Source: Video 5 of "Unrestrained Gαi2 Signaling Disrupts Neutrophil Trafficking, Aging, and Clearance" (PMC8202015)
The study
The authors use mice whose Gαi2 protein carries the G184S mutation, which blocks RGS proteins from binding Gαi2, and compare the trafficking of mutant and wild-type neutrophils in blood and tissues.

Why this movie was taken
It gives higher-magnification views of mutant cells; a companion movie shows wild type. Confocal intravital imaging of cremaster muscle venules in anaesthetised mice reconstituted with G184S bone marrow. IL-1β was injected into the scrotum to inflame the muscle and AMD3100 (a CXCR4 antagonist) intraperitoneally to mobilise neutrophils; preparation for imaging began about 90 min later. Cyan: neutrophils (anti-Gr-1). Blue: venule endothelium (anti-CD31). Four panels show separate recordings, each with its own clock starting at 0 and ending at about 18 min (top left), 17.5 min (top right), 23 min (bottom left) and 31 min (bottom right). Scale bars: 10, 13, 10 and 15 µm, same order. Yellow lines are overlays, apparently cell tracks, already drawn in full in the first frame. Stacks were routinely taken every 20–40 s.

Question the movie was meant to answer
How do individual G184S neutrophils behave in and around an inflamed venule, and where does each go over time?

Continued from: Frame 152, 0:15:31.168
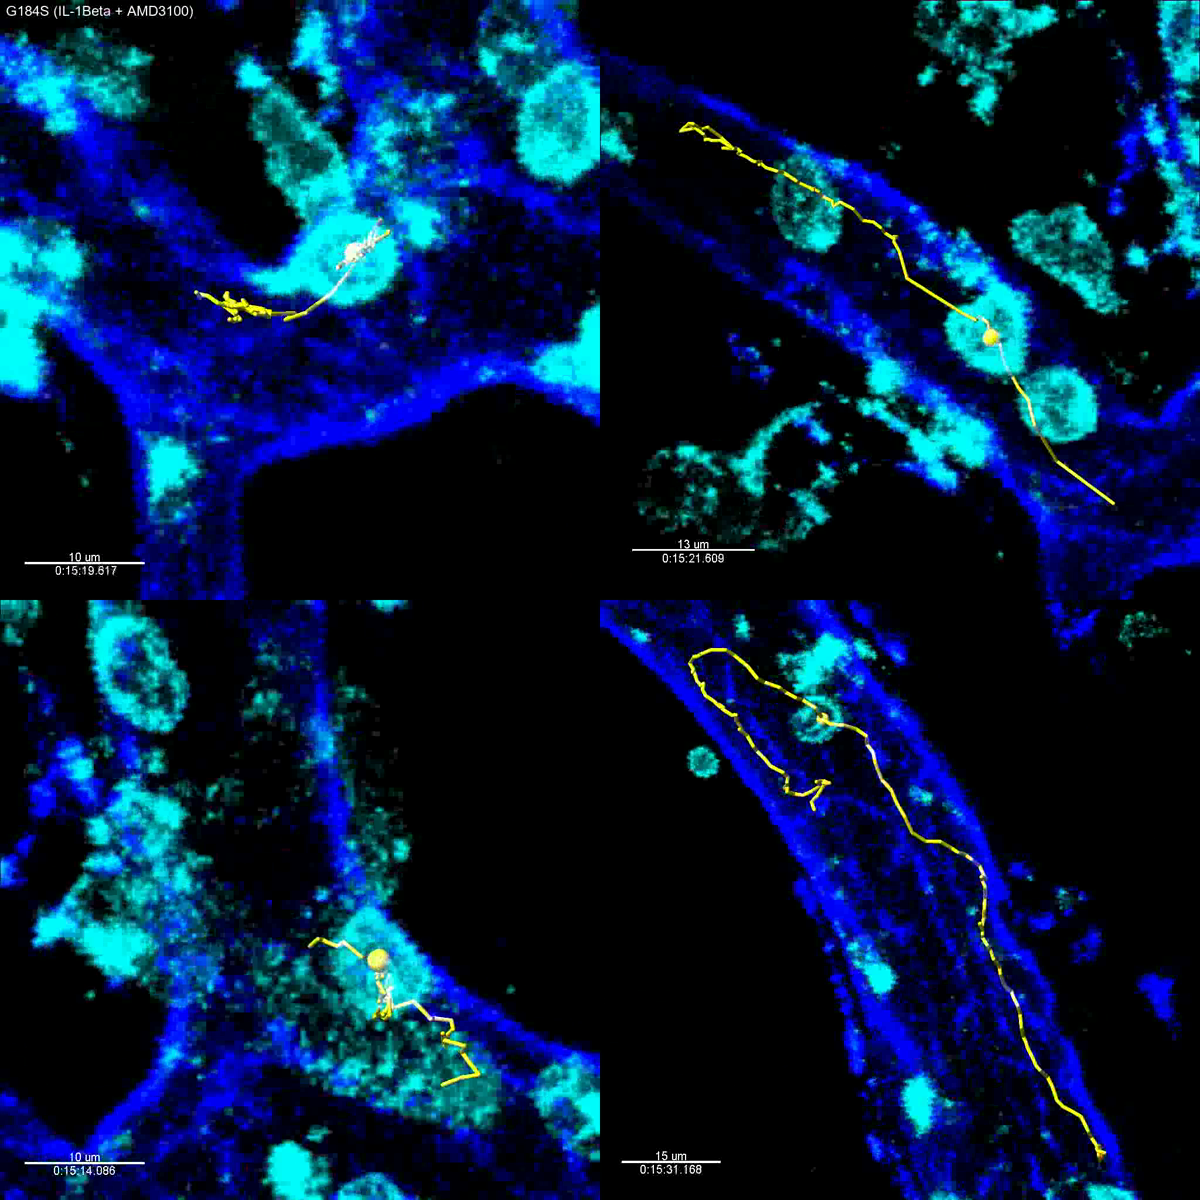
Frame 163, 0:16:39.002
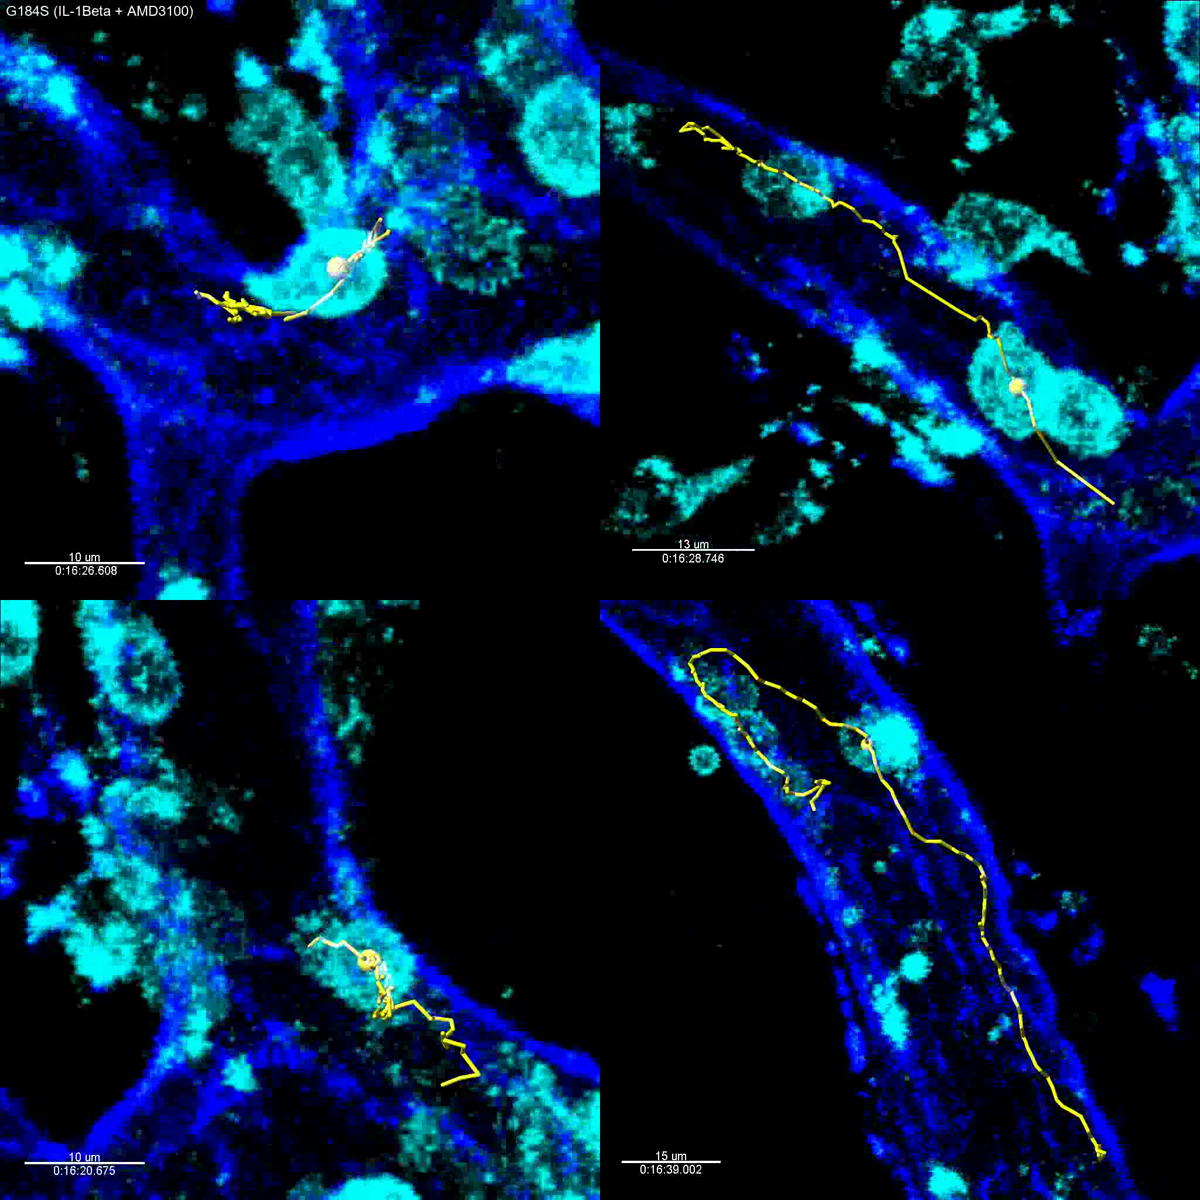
The rear of the emigrating mutant neutrophil beside the upper-right venule finally appears to be letting go. The beaded tether loses its stretch nearest the wall, mostly after about 16:04, and a shorter elongated strand remains farther out in the tissue. Release is therefore late rather than blocked. On the other side, a tissue neutrophil crawls about 8 µm to this venule and spreads along the CD31 edge, trailing a tail. This may be perivascular crawling; overlap in depth means re-entry cannot be claimed.

Inside, the tracked cell elongates toward its arrested neighbour and crawls about 6 µm into contact, so the two now look like one bilobed body.

In the lower-right venule, the tracked cell keeps about 7 µm/min until a brighter neighbour draws alongside. Ring-shaped cells hold for only seconds mid-lumen, supporting transient capture or rolling.

At lower left, the dim signal gives way within 12 s to a rounded cell that later leaves, favouring motion smear, while the tracked cell holds. The branch-point cell flattens around the corner, moving only about 2 µm.

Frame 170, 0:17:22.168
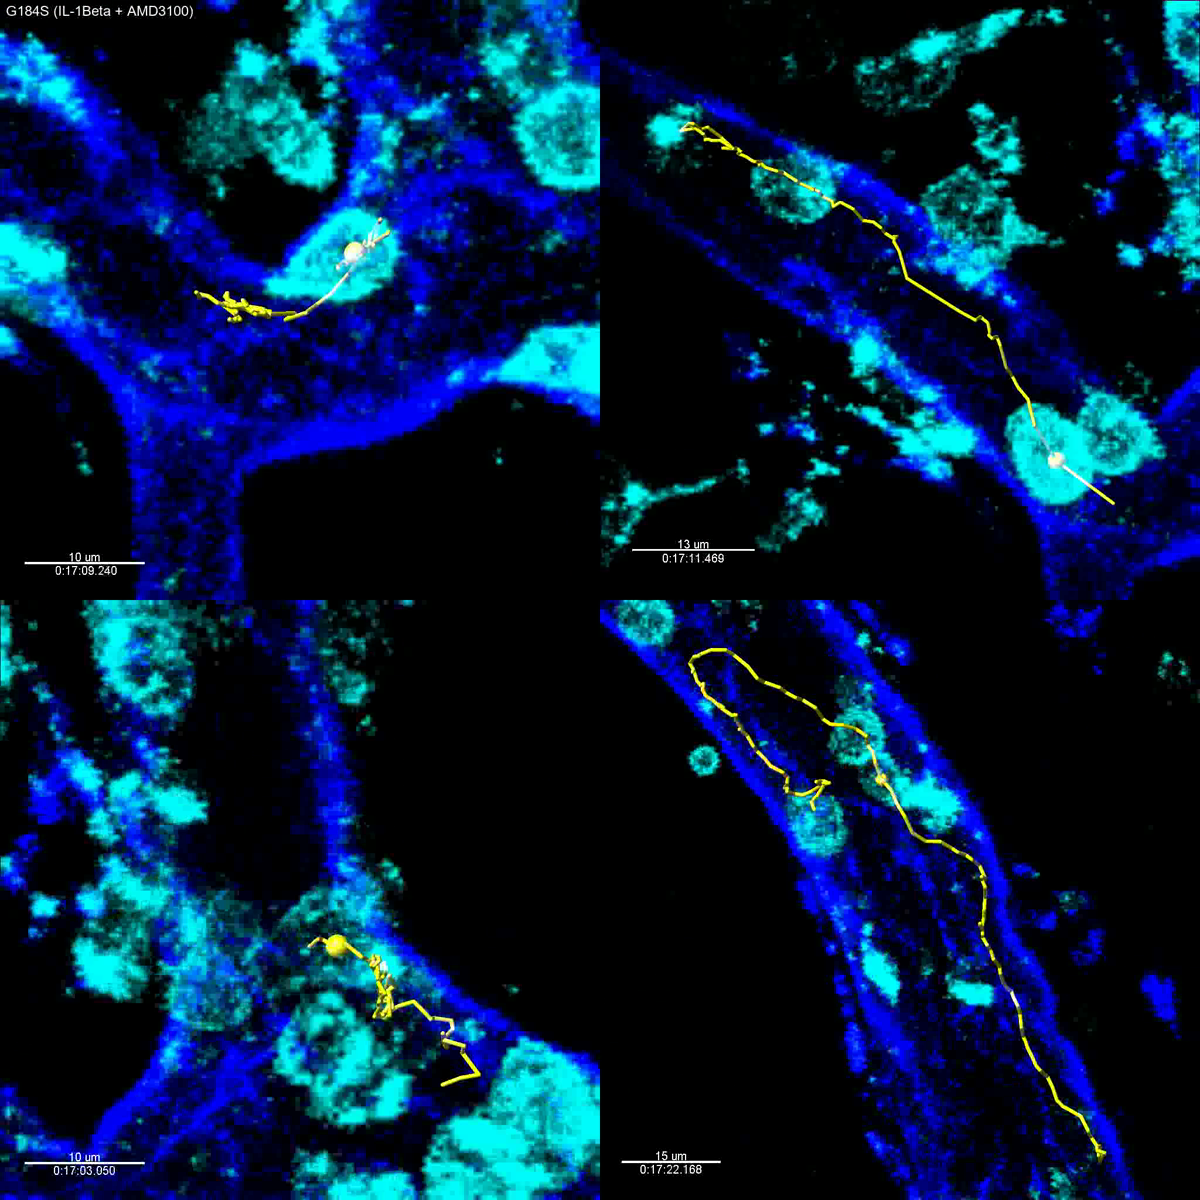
At the branch point, the second mutant neutrophil in the tissue gap separates from the tracked cell and the wall. Their bridging Gr-1 signal narrows and is lost within about 25 s, leaving a CD31-free gap. The break itself is quick, but a body has extended into this gap, with its base at the wall, for more than six minutes. If it is one cell, emigration stalled at rear detachment and then finished abruptly; exchange with neighbours in the crowd cannot be excluded, and the crossing was not resolved. The tracked cell shortens against the endothelium, advancing only about 2 µm.

In the upper-right venule, the tracked cell rounds up and travels about 9 µm past its neighbour, which itself moves 4–5 µm. Their contact was therefore loose and adhesion reversible. In the tissue, the perivascular cell draws in its tail, while another neutrophil elongates.

At lower left, the tracked cell leaves its long-held site by about 3 µm and its body becomes broad and dim, probably through spreading. From about 17:03 Gr-1 also shows at and just outside the adjoining CD31 edge, perhaps a first protrusion, though faint perivascular signal has lain there before. Large rounded cells then appear beside it in the lumen, too abruptly for crawling.

In the lower-right venule, the tracked cell keeps about 8 µm/min, but its brighter neighbour pulls ahead.

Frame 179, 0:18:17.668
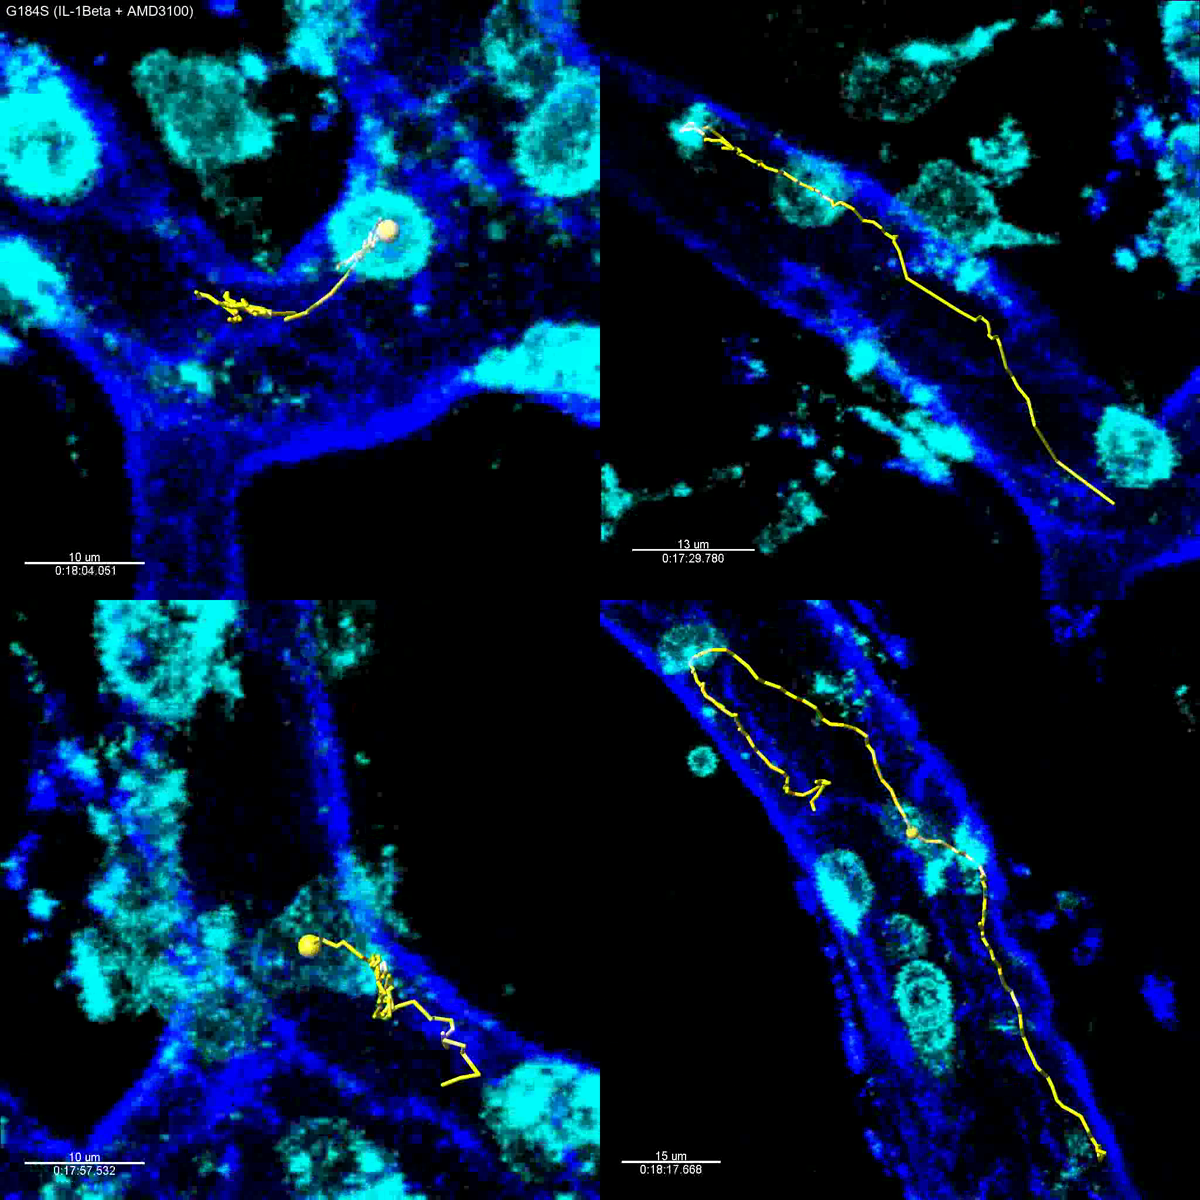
At the branch point, the tracked mutant neutrophil releases its rear and rounds up. Its pointed tail retracts between about 17:27 and 17:45 as the body advances roughly 3 µm, so the endothelial hold is loosening without exit. A neighbour touches it for only seconds, while a large cell arrests nearby for at least 18 s. The tissue-gap cell moves about 5 µm farther from the wall, leaving only faint Gr-1 strands, which strengthens the case for emigration.

In the upper-right venule, the tracked cell merges with its neighbour, then one cell is gone within 12 s. The survivor's position fits the neighbour, so the tracked cell probably detached into flow. That recording then ends.

In the lower-right venule, the tracked cell speeds up to about 9–10 µm/min, still near its brighter neighbour. Other cells move 8–10 µm the same way, but a small bright body creeps against them until it joins one.

At lower left, a large luminal cell vanishes within 18 s, indicating brief contact; the tracked cell moves about 2 µm.

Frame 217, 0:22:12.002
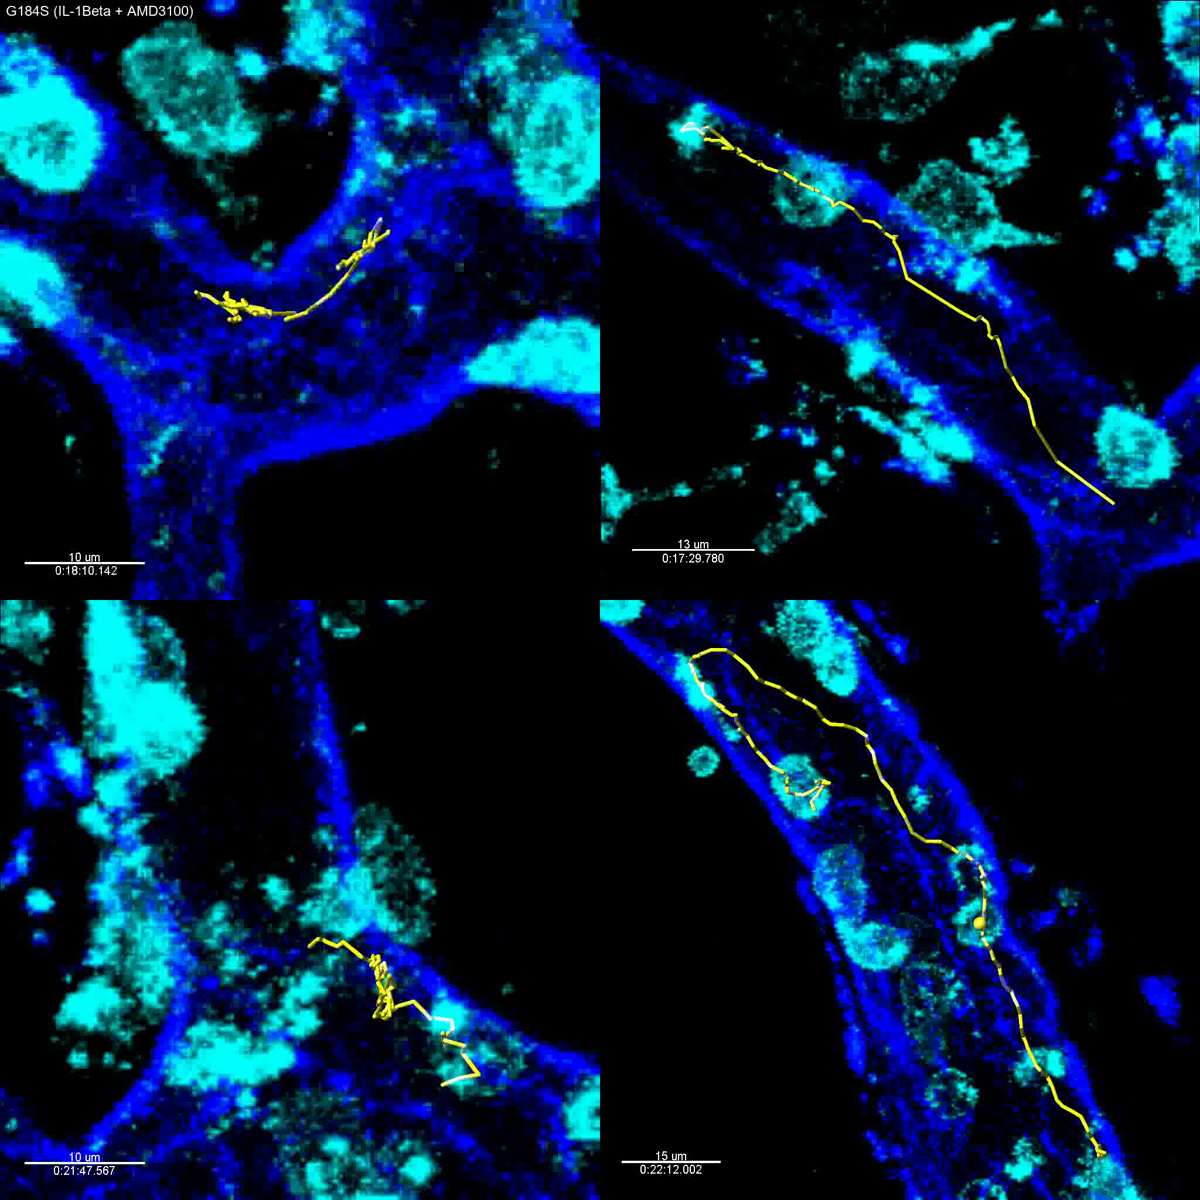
At lower left, the neutrophil lying where the track ends now appears to cross the endothelium, the clearest transfer from lumen to tissue so far. Its dim body first spans the CD31 boundary; the outer lobe grows from about 20:35. Mostly in the last 36 s the luminal part disappears, leaving a rounded body outside with brighter Gr-1 at the wall. This fits diapedesis through a narrow opening with the rear still passing, though luminal detachment beside a separate tissue cell remains possible. The tracking marker has ended, but a dim body remains at the track's end in successive stacks until this transfer, so it is probably the tracked cell. On the opposite wall, two bright cells arrive and hold.

At the branch point, the rounded tracked cell vanishes between the last two stacks, about 12 s apart, as that recording ends, so its loosening probably finished in detachment.

In the lower-right venule, the tracked cell slows from about 9 µm/min to a near-stop, while another glides about 27 µm and then stops near the track's origin. Both suggest renewed integrin braking.

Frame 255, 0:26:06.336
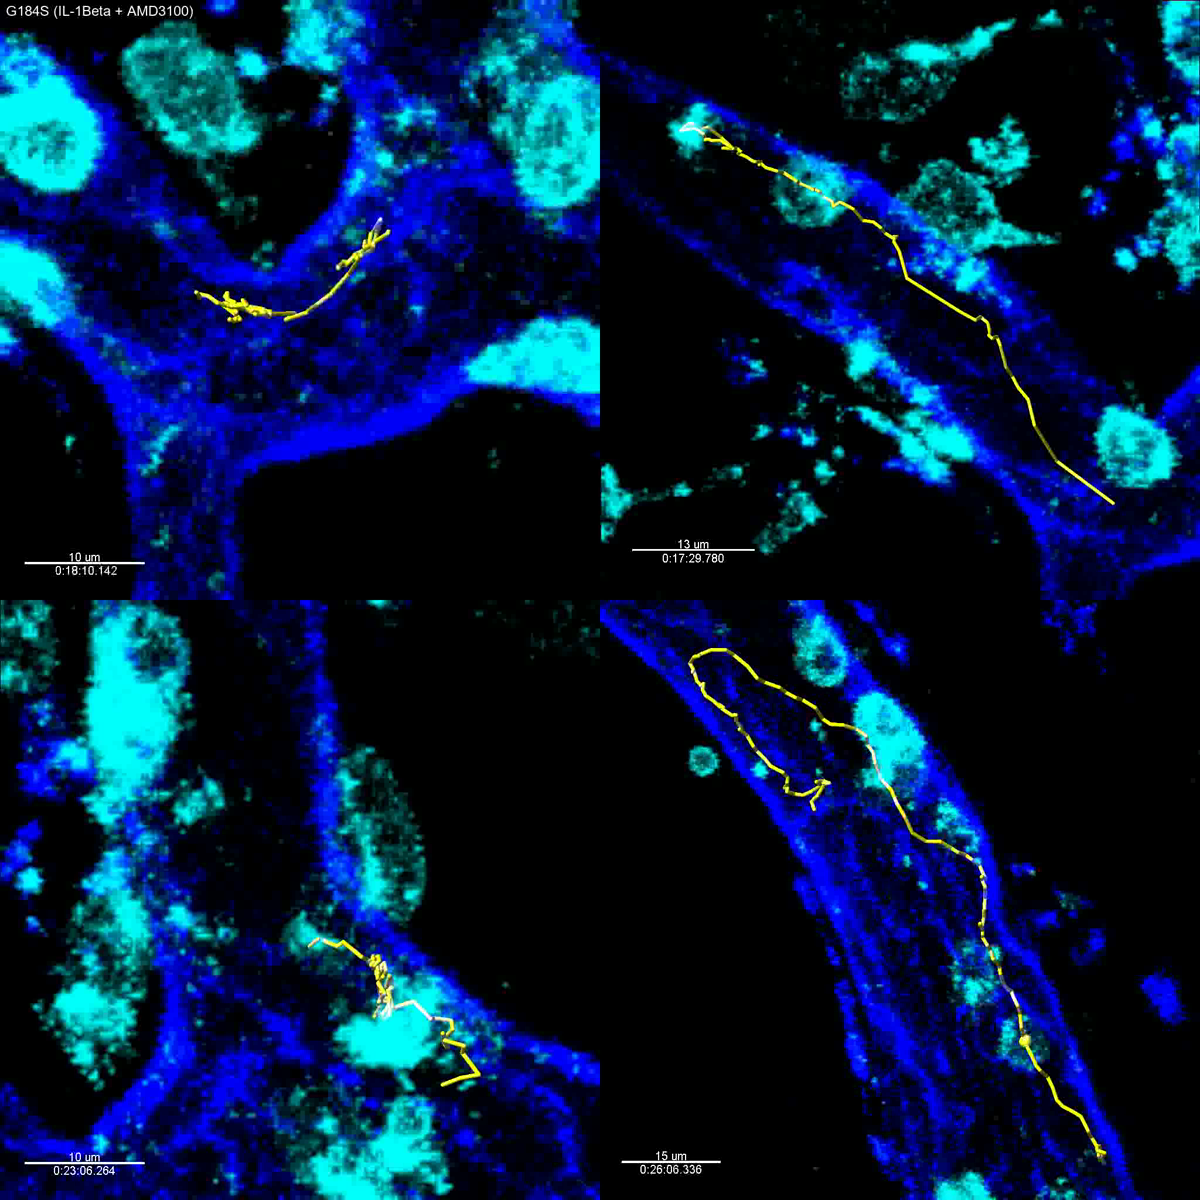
At lower left, the mutant neutrophil at the wall appears to finish crossing. The bright Gr-1 patch that bridged its crossing point passes to the outer side of the CD31 edge by about 22:18, as expected of a rear pulling through last. By the end of that recording, at about 23:06, the body lies outside, stretched along the wall with the bright patch still at its base. It has shifted only about 2 µm, so it is spreading beneath the endothelium rather than heading into tissue. That strengthens the diapedesis reading, although a dim luminal body nearby leaves some doubt. A large cell settles in the adjacent lumen too late to follow.

In the lower-right venule, the tracked cell's near-stop was another pause: it resumes crawling along the endothelium, averaging about 5 µm/min, without exiting. Crowding peaks near 24:08, then the opposite wall clears within about 80 s. The cell that halted near the track's origin holds until about 24:40, then leaves the wall as an elongated body stretching about 8 µm into the lumen toward a bright newcomer opposite, and is lost beside it by about 25:30. Cell-to-cell contact may have pulled it across, but later loss into flow is possible. The newcomer crawls about 8 µm along the tracked cell's wall. The other recordings have ended.

